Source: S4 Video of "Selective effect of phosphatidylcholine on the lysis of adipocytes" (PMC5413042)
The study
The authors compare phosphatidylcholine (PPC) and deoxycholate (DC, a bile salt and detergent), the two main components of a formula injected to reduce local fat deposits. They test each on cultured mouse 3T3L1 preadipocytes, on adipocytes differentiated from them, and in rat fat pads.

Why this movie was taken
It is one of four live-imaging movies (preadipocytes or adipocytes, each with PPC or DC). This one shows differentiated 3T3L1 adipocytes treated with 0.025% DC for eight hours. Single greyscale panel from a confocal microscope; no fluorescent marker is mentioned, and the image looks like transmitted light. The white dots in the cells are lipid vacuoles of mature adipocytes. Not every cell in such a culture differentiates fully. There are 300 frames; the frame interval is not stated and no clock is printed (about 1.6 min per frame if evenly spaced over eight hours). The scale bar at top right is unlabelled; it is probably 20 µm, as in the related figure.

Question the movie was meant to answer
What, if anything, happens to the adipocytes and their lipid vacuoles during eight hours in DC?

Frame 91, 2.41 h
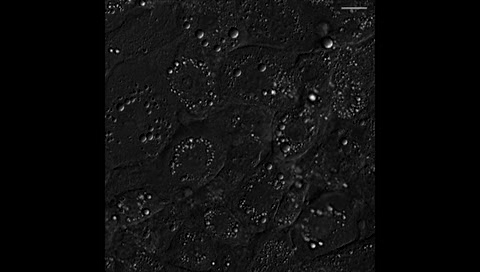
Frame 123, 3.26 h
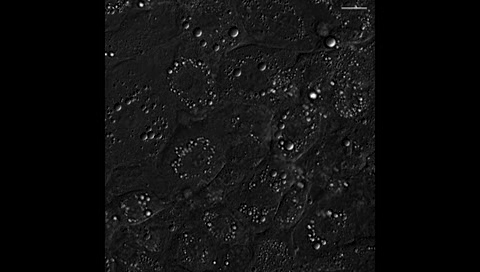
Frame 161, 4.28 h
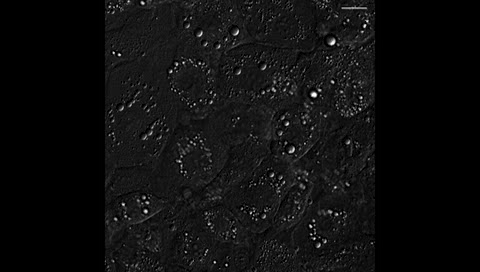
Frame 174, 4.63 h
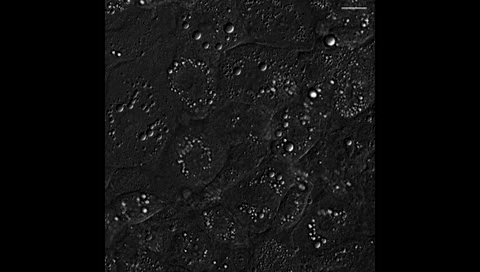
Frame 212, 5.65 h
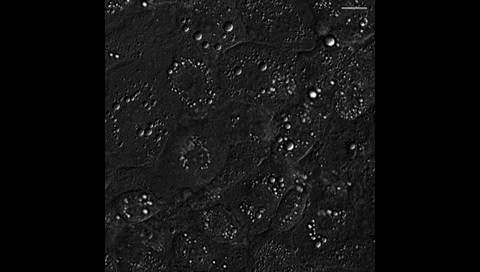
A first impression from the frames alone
The droplet cage collapses inward while the cell's own margin stays wide. Frames: the droplet ring narrows from about 41 to 24 µm (if the bar is 20 µm), its lower side opens and its upper-left cap turns into blurred, roughly radial streaks from about 3 h. A broad curved cell margin appears on the lower right from about 2.3 h and does not follow the droplets inward, so a wide smooth zone is left between cage and margin. Inference: whole-cell rounding should bring the margin in too, so this looks more like centripetal collapse or retraction of an internal scaffold (vimentin cage, microtubules or ER), with the cap tilting out of focus. Other work describes vimentin cages around adipocyte droplets, which makes that scaffold a plausible candidate. The neighbouring upper-left ring hardly changes, so the event is cell-specific.

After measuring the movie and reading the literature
Fat droplets close in on one nucleus
During eight hours in deoxycholate, one of five measured fat cells closed its ring of fat droplets to about half its diameter, apparently around the nucleus, while a nearby edge stayed put; there is no untreated movie to say whether the drug caused it.

The tests that would settle this finding cannot be run: there is no z-stack, no label and no untreated movie. What follows is one clear cell, one partial case and three ringed cells that do not close.

One adipocyte left of centre carries a wide necklace of droplets, and during the movie the necklace closes. Its diameter falls from about 48 to 25 pixels (38 to 20 um if the bar is 20 um) and both axes shrink. Narrowing begins around frames 47-62. Droplets move: 32 of 41 long tracks go inward, against 19 of 46 in a still neighbour. Summed tracked steps, about 11 pixels, resemble the loss of radius over the whole movie, though they do not match it interval by interval. A tilted rigid ring would keep one axis. At the end the necklace encloses nucleolus-like dots, so the droplets have probably come to lie around the nucleus.

The line at the lower right does not follow. It is not new at 2.3 h: at frame 1 it touches the ring, and a gap of roughly 11 um then opens. Part of the ring also leaves focus: its in-focus signal more than halves after frame 80. A change in cell height therefore contributes, and true three-dimensional shrinkage is unknown.

The first reader took the unchanged upper ring as proof that the event is cell-specific. That cell had almost stopped moving by frame 45, so it is a poor contrast. The lower-right cell closes in part and stops at frame 128. These three cells suggest that arrest locks a ring at its current size, but two other ringed cells keep moving and do not close. Continued motion is thus not sufficient, and I do not claim a rule.

The scaffold idea is untested. Vimentin cages known in adipocytes surround single droplets, not the ring. Engineered vimentin clustering moves organelles without altering cell spreading, so the idea is plausible. Perilipin-dependent droplet clustering near the microtubule-organizing centre is the nearest known result.

No ring closes by eye in the PPC movie, but its cells become static early; preadipocytes lack such rings. The role of deoxycholate is unproven.

The paper prints this same field at 0 and 8 h in Fig 2D. Both ring sizes are visible there, but the passages read speak only of vacuole loss and viability. Perinuclear droplet clustering is known; this is a modest new case in one cell.

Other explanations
1) Optical section sliding towards the pole of a droplet shell as the cell's height changes (25% as main cause). For: blurred cap, falling droplet signal and number, imperfect interval match of tracks. Against: long tracks move inward rather than fade in place, and inner dots stay sharp. A z-stack would decide. 2) Pure tilt (3%): would spare one axis; both shrink. 3) Whole-cell rounding (7%): the lower-right line does not come in, but the other sides of the cell are not resolved. 4) Nuclear shrinkage carrying the ring (3%): the ring begins at about 38 um, whereas nucleus-like discs in B and C are roughly 15-20 px (12-16 um, by eye). 5) Drift or display scaling (<2%): ring B keeps its size. The reader's 'cell-specific' contrast is weak because B froze at frame 45; D and E are better contrasts and also do not close, so the event is in fact uncommon in this field, but not for the reason given.

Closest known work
Nearest, PMC3692517 (opened, passages): perilipin-1 clusters droplets near the nucleus/microtubule-organizing centre in HEK293 cells; nocodazole does not undo clusters but impairs dispersion. Same: central droplet clustering. Differs: overexpression, no ring closure over hours, no detergent. PMC12237251 (opened, passages): engineered perinuclear clustering of vimentin moves ER sheets and mitochondria without changing cell spreading. Same: internal retraction with margin fixed; differs: forced motors, no lipid-droplet result in the passages read. PMC3938729 (opened, passages): vimentin cages surround individual adipocyte droplets, not the whole ring; no collapse. PMC3261832 (opened, passages): PPC/deoxycholate toxicity in 3T3-L1, no droplet motion. PMC5407891 (opened, passages): live 3T3-L1 droplet fusion and mitosis, no ring closure found. Abstract opening only: PMC3376126 (withaferin A makes a perinuclear vimentin aggregate), PMC4947189 (septin 9, microtubules and perinuclear droplets). Left as new: only the time course of one ring closing onto the nucleus in a deoxycholate-treated adipocyte.

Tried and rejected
Drift, duplicate frames, global refocus. Tilt (both axes shrink). Nuclear shrinkage. The claim that the margin first appears at 2.3 h (present at frame 1). A general 'moving cells close, arrested cells are locked' rule: withdrawn, because D and E move throughout without closing. PPC rings as a clean negative control: static early. Limits: late hull sizes in A include some inner dots and miss blurred droplets; nearest-neighbour links in a crowded ring can swap identities, and step averages may follow the ring rather than single droplets; in C the visible edge moved outward from about 15 to 33 px by frame 100 on a fixed-centre kymograph, so cell spreading or swelling may accompany its change.

